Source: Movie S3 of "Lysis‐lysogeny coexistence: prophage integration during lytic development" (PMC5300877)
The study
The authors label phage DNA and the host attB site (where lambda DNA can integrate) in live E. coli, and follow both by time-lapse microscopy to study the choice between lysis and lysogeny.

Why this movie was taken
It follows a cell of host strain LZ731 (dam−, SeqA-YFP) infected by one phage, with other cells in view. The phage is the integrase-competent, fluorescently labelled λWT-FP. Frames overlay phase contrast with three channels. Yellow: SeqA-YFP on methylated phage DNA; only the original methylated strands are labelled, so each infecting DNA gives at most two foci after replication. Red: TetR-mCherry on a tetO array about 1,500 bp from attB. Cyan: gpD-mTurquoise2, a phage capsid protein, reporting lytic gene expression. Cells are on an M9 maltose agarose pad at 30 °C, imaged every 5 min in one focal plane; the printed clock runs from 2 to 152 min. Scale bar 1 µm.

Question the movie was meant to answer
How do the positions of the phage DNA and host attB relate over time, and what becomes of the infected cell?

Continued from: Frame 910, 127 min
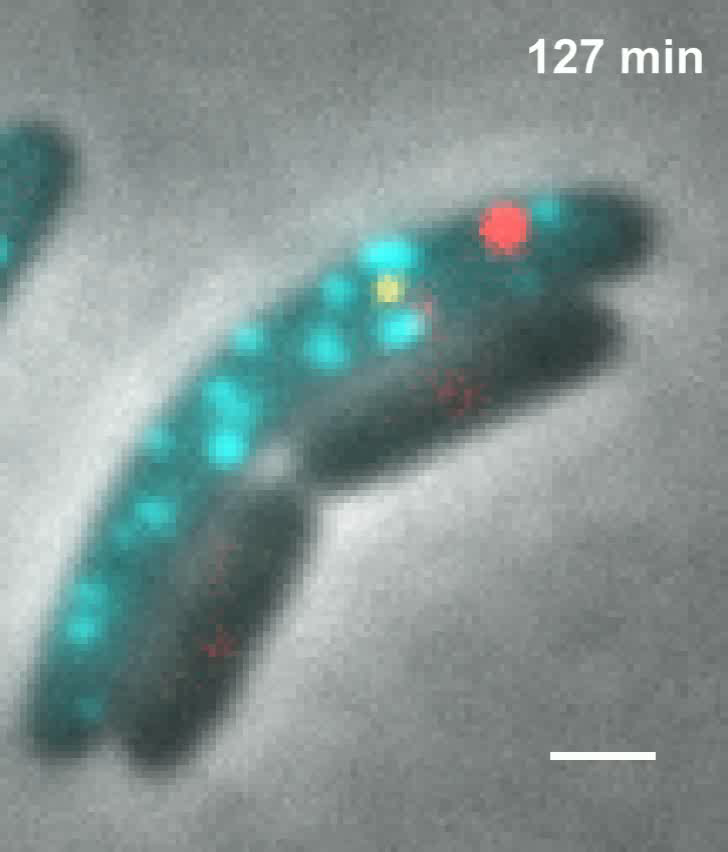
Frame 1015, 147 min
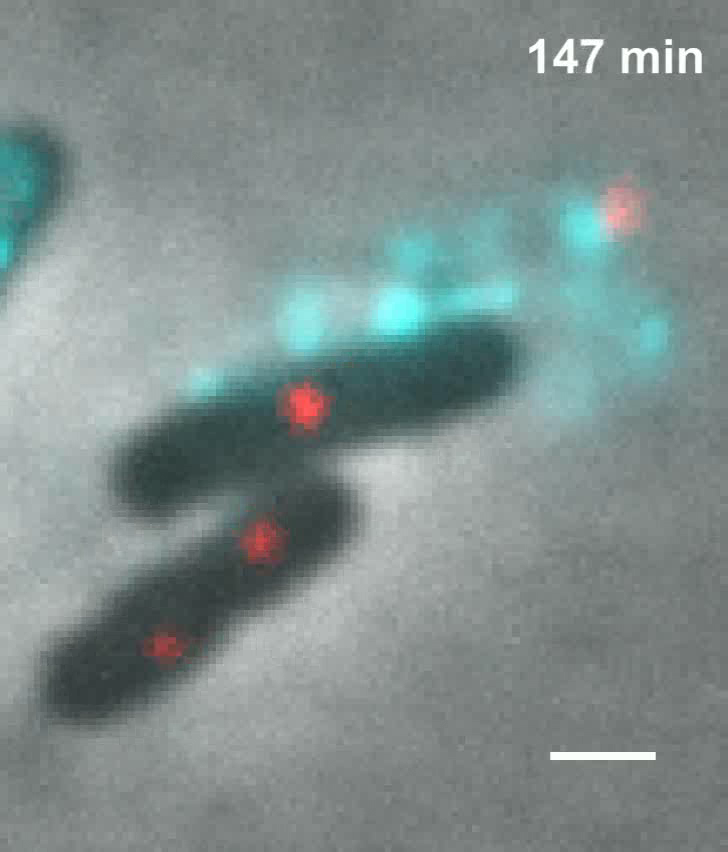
The infected cell has lysed, which settles its fate: between 127 and 132 min its phase-dark body vanishes and gpD-mTurquoise2 spills beyond its former outline. In lambda generally, holin opens the inner membrane, endolysin cuts the peptidoglycan and spanins disrupt the outer membrane (PMC10865782); turgor then bursts the cell, fitting a collapse within one interval. The released gpD shifts about 2 µm toward and past the former far pole, leaving the phage's starting half nearly empty. The envelope therefore probably failed near the far pole; lambda lysis usually starts at a pole in other work (PMC10865782). The remaining gpD foci are probably clusters of released capsids trapped on the pad, though aggregates remain possible, and they move little afterward.

SeqA-YFP is lost at lysis, so the phage DNA is no longer trackable. It was still within about 0.5 µm of attB in the last image before the burst, so the pairing ended only with the cell; whether the two DNAs had recombined remains unknown. The intense TetR-mCherry focus is carried about 1 µm outward and persists in the debris, paler, perhaps on residual host DNA.

The uninfected daughters swing into the vacated space but stay intact. Their attB signals brighten by 147 min, so the earlier fading was probably a shift of focus. One daughter's attB copies now lie about 1.4 µm apart. The third cell still gains gpD without lysing.

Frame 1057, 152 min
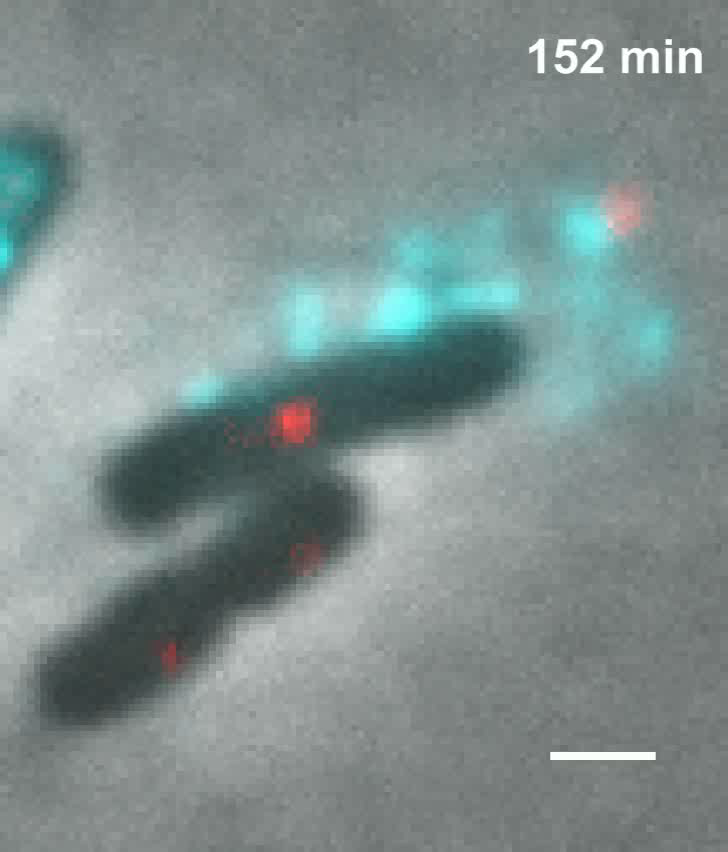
The infection is over in the lysed cell, while the uninfected daughters keep growing and segregating their chromosomes. The lower daughter's attB copies move from about 1.4 to 1.6 µm apart, one on each side of a slight narrowing near midcell that may be an early division site. Their TetR-mCherry foci dim again after brightening by 147 min, which favours movement through the focal plane. The other daughter shows a faint signal about 0.5 µm from its bright focus, possibly a newly separated attB copy, but one frame cannot establish that.

The gpD clusters and the TetR-mCherry focus in the debris hold their places, so this material is probably trapped on the pad. Neither daughter shows a clear SeqA-YFP focus or its own gpD foci, so there is no sign of reinfection, although progeny DNA copied in a dam− host would escape SeqA labelling. The third cell remains intact with gpD.

Overall, the phage DNA met attB briefly several times, then stayed beside it from 62 min until the infected cell lysed. That sequence is what integration inside a lytic cell would look like, though position alone cannot prove it.

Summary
Lambda injects its DNA into *E. coli*, where it can recombine with attB to form a prophage, or replicate, make capsids and lyse the cell. At 2 min the phage DNA, marked by host SeqA-YFP, lay near one pole, about 1 µm from the nearest attB. Until 57 min, phage DNA and attB met and parted repeatedly, probably by random motion within a segregating nucleoid. Two SeqA-YFP foci at 37 min suggest the phage DNA replicated. From 62 min until the last image before lysis, phage DNA and attB stayed within 0.5 µm, while gpD-mTurquoise2 became clear by 77 min. The infected cell kept elongating without dividing, whereas its uninfected-looking neighbour had almost divided by 77 min. gpD gathered into foci by 112 min, probably capsid clusters, and these brightened through 127 min. The cell lysed between 127 and 132 min, throwing gpD mainly toward its far pole and losing its SeqA-YFP focus. The neighbour's daughters survived.

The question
Largely. The fate is clear: gpD accumulation (67–127 min) and cell collapse (by 132 min) show lysis. The positions changed from brief encounters (7, 22, 42–47 min) to a lasting association: at every time point from 62 to 127 min the foci were 0.2–0.5 µm apart, while the cell grew and both moved. The study's lysogeny movie shows gaps mostly of 0.2–0.6 µm, and its typical lytic movie mostly wider ones, so this pairing is what integration inside a lytic cell would look like. It is not proof. In the study's movie of an integrase-negative phage, phage and attB also stay about 0.3–0.5 µm apart for the last 40 min before lysis. Confinement near attB can therefore mimic integration, and no frame here shows recombination.

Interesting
1. Lasting phage–attB association overlaps late gene expression. One phage copy may have integrated while others drove lysis. I am confident of the association and moderately unsure of integration, because an integrase-negative phage can look similar. Compare how often and how long pairing lasts in many int+ and int− infections and in attB-deleted hosts, and detect attL/attR junctions in gpD-positive cells.

2. The infected cell elongated without dividing while its neighbour divided. In the companion movies, two lytic cells also lysed undivided, while the lysogen divided. Phage may block division: lambda Kil inhibits FtsZ ring assembly during lytic growth (PMC3961180). I am confident of the difference but not of its cause, since the infected cell was longer from the start. Compare kil− phage, with labelled FtsZ, in size-matched cells.

3. Two attB copies merged by 67 min into one intense TetR-mCherry focus toward the far pole, which lasted until lysis and persisted in debris at 152 min. In other work, expanding phage DNA pushes attB toward one side in 108 of 179 lytic cells (PMC7393140), which would fit gpD foci filling the other side here. Unresolved overlap is also possible, and replicated phage DNA is unlabelled in this movie. I have low to moderate confidence in the mechanism. Count attB copies in 3D alongside labels for the nucleoid and replicated phage DNA, in many infected and uninfected cells.

